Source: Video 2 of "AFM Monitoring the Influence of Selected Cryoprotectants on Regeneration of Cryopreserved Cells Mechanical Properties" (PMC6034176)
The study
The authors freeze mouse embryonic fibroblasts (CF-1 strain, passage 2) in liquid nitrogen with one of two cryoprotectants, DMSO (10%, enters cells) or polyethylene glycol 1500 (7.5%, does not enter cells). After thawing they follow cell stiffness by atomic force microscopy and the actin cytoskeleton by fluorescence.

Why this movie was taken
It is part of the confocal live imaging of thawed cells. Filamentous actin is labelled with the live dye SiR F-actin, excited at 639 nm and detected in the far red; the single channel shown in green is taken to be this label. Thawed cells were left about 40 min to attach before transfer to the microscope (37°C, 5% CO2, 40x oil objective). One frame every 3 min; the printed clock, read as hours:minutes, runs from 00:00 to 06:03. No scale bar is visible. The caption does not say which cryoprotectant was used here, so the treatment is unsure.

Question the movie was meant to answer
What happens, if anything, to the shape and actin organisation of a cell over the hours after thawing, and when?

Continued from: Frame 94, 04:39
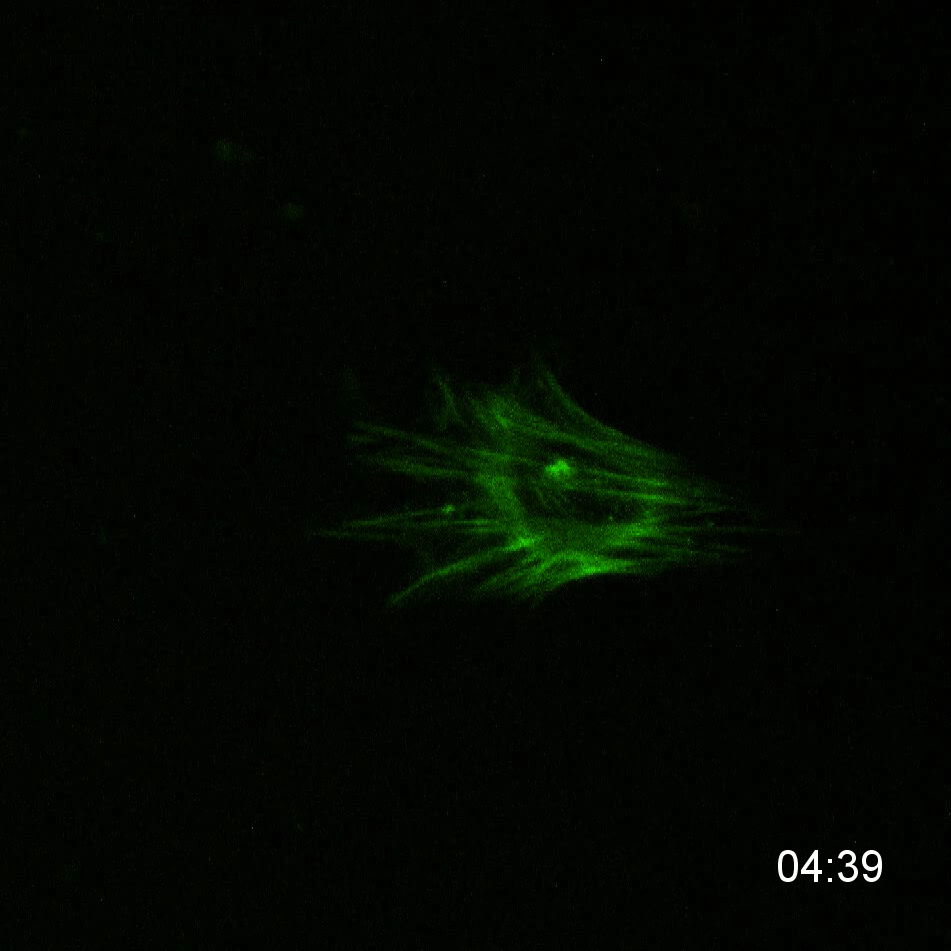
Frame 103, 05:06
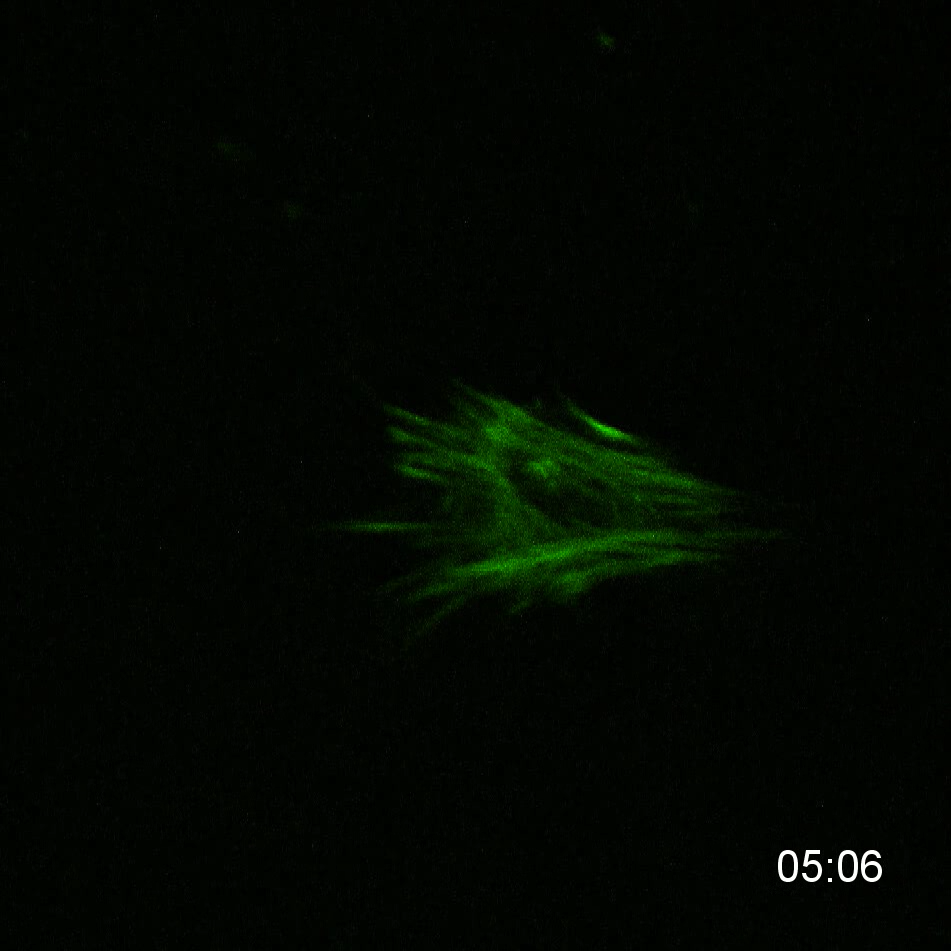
The fibroblast draws out an upper spike, loses it abruptly, and ends with longer, more parallel cables along its left–right axis. The spike sharpens and lengthens from about 04:48 to 04:57 beside an increasingly concave upper-right edge. By 05:00 it is gone, and a short, thick F-actin bundle lies along that edge. This slow stretch and sudden loss fits an adhesion (unlabelled) failing under tension. The bundle's peak brightness rises by about 70% between 04:57 and 05:06 while the rest of the cell holds steady, so the change is local and not a focus effect; the freed bundle probably recoils and shortens, packing its filaments more densely.

Below the nuclear region, strands that fanned from the short arc align from about 04:54, and by 05:06 a nearly continuous bundle runs from the splayed lower-left end toward the right tip. The upper-left fibres shorten into blunt, partly hooked ends, which may mark slackening anchors there, while the thin left bundle still holds. The bright nuclear-region body persists until 05:00, then fades somewhat with nearby detail, so focus drift may explain that.

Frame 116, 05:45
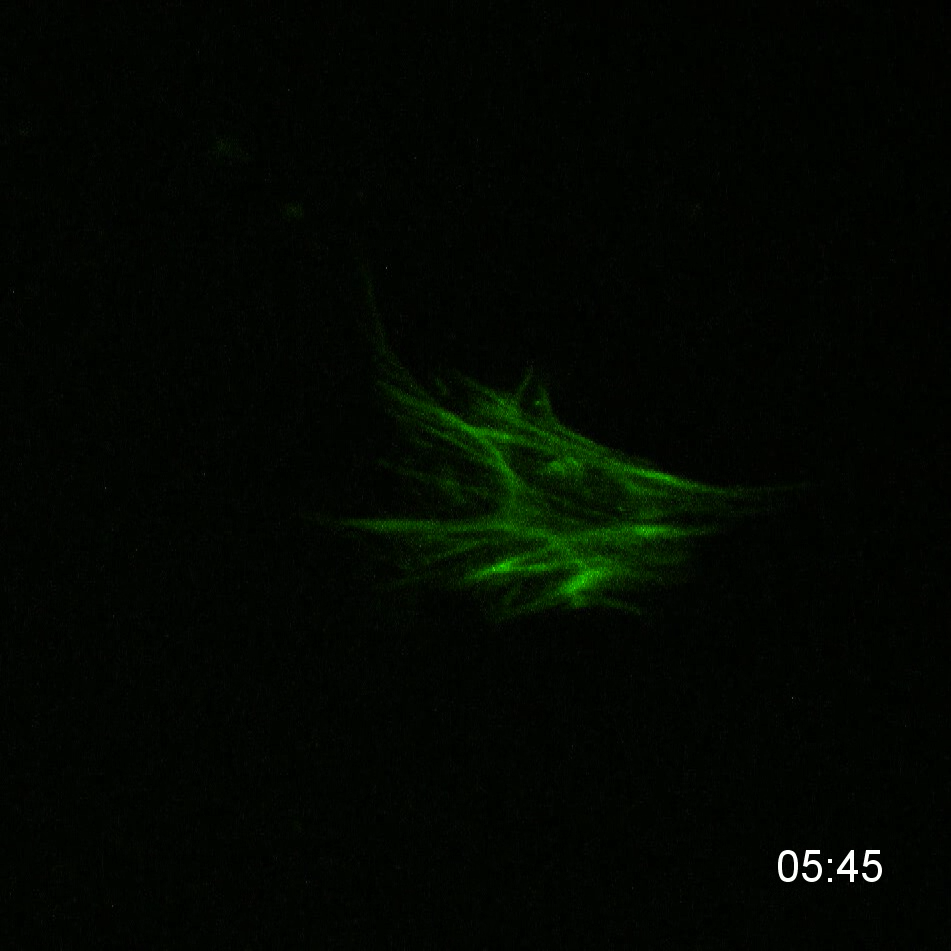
The fibroblast is rebuilding its upper-left anchorage and rearranging its lower cables. A faint upper-left process at 05:12 becomes a distinct F-actin strand by 05:24. By 05:33 it is a thick bundle, and by 05:36–05:39 it curves continuously along the left of the nuclear region. It holds or gains strength up to 05:33 while the rest of the cell dims slightly, so recruitment of filaments onto a newly loaded adhesion (unlabelled) is likely. By 05:45 it has splayed into several strands, with a thin process reaching much farther up.

The short bundle on the upper-right edge thins from 05:12 and is gone by 05:33, as expected if a cable disassembles after losing tension. Below the nuclear region, the long oblique bundle of 05:06 breaks into shorter pieces, but the thin left bundle becomes continuous with fibres on the right, and by 05:42 one straight cable spans the cell, so the left–right pull is rerouted rather than lost. A bright knot builds on the lower margin from about 05:30, perhaps by contraction. Small spikes on the upper margin, visible from 05:39, suggest fresh probing. Refocusing at 05:36 sharpens detail, but the nuclear-region body remains visible throughout.

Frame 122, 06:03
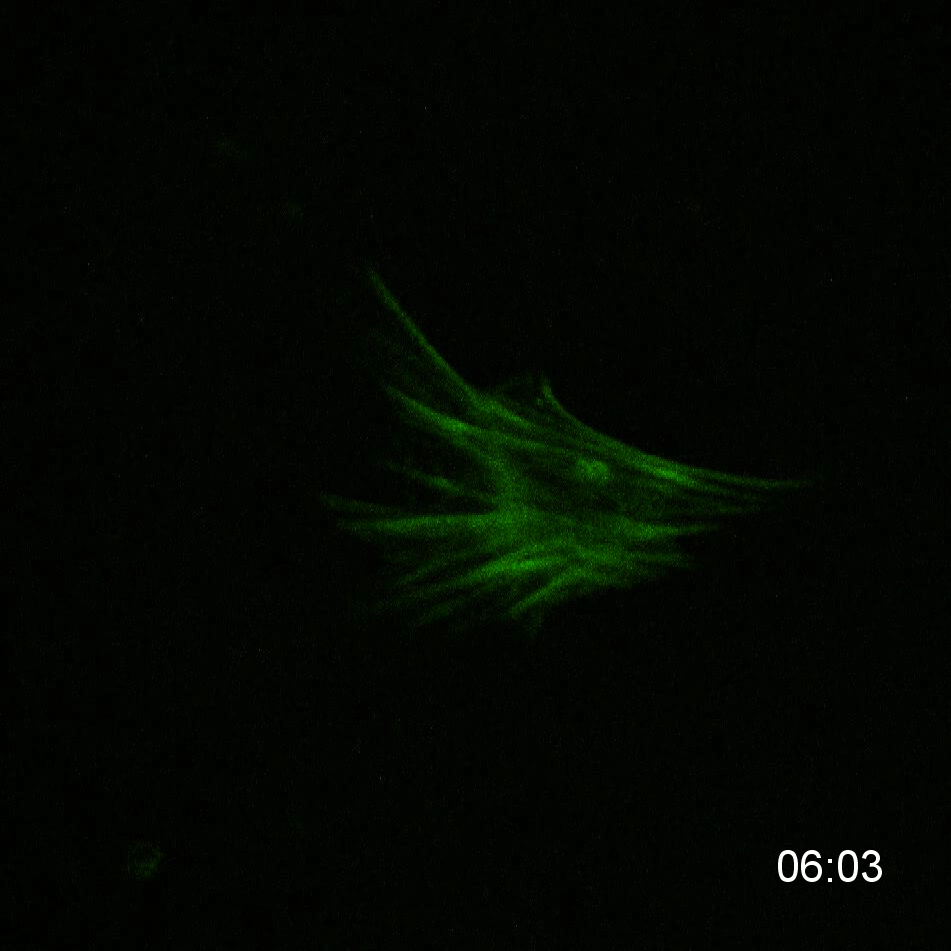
The fibroblast is loading its new upper-left anchor and spreading its pull over a fan of left-side cables. The thin process there barely lengthens: its tip holds position while its shaft straightens from about 05:51 and its F-actin roughly triples by 06:03. The rest of the cell dims by less than a tenth, so this local gain fits myosin tension on a firm adhesion (unlabelled) recruiting filaments into a stress fibre.

The upper-margin probes sort themselves: the left spike is lost by about 05:54, while the right one stays at the end of a smooth concave edge bundle. The lower knot, still bright at 05:54, drops sharply by 05:57 and disperses by 06:00, and strands pointing lower left become clearer. Debris on the glass keeps its sharpness across that drop, so the knot's actin is probably redistributing, although softer focus also blurs the bundle left of the nuclear region.

The cell ends broad on the left and tapered on the right. This hints at polarity, but no lamellipodium or sustained migration confirms a front. After six hours it remains spread and contractile, continually remodelling its actin, with the nuclear-region body persisting.

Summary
A fibroblast holds its shape by balancing actomyosin tension against substrate adhesions (unlabelled here), and this thawed cell builds that balance and then keeps revising it. At 00:00 it is round, with a continuous F-actin cortex. By 00:21 the cortical band is less than half as wide and about twice as bright. From 00:33 a thin, ragged fringe reaches out at the glass, probably the first lamella. The section then rises off the glass, and at 01:30 a refocused view shows a spread, multi-cornered cell full of stress fibres, covering about twice its earlier area.

From then on, corners are repeatedly stretched, lost and replaced. A lower tension arc forms by 02:21, a corner gives way by 02:36 and that edge is pulled inward by 03:06, the upper apex is gone by 04:18 and another spike is lost by 05:00. Pull shifts to a left–right axis from about 03:27, and a new upper-left anchor strengthens from 05:24 to 06:03. Dim spells ending at 01:30, 03:06, 04:39 and 05:36 are mostly focus loss: debris on the glass vanishes or dims and returns with the cell, and total signal in sharp views stays nearly constant from 01:30 on, so bleaching is small. The cell ends spread and contractile, without proven migration.

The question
The movie answers this in good part. The cell changes from round with cortical actin (00:00–00:30) to spread with stress fibres (01:30), and it remodels these through 06:03. Debris on the glass is sharp from 00:00 to about 00:45, so the early round outline is real, and it returns to nearly the same place at 01:30, so this is the same cell. Spreading visibly begins at about 00:33.

What stays hidden is when stress fibres first form, somewhere between about 00:48 and 01:27, and the sudden step at 01:30 is not the true speed. In the companion movie of the study, another cell already has fibres across its base at 00:00 and more than doubles its area by 01:51 without any jump. Cells in other work, without freezing, commonly have stress fibres 1 h after plating [PMC6310885]. One cell, with no unfrozen control and an unknown cryoprotectant, cannot show whether its timing reflects freezing or ordinary attachment, or whether stiffness recovered.

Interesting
1. A bright F-actin body stays in the nuclear region from 03:06 to 06:03, first as two round bodies. It is brightest when debris on the glass is sharp, so it probably lies low in the cell, and in sharp views its contrast falls by more than half over these hours. It could be an actin-coated vesicle, an aggregate or trapped dye. Its persistence is fairly sure, its identity is not, and a link to the 00:00 cluster is speculative. Z-stacks with membrane, endosome and nuclear markers, plus LifeAct in unfrozen cells, would test this.

2. Anchors often hold or stretch, then vanish within a few minutes (02:36, 04:18, 05:00). After the last loss the freed bundle brightens by about 70% in nine minutes and then disassembles, as expected of a cable that recoils and loses tension. I am moderately sure of the pattern, less of the cause. Paxillin imaging with traction force microscopy, with and without blebbistatin, would test it.

3. Compact knots form on the lower margin (from about 04:00; 05:30–05:54). They may be transient myosin-driven contractions where cables converge. The end of the first coincides with refocusing, so its dispersal is unsure; the second builds over about 15 min and drops within a few minutes while debris stays equally sharp, so it is more likely real. Myosin light chain imaging in fast z-stacks, with laser cutting of adjoining cables, would show whether they carry tension.

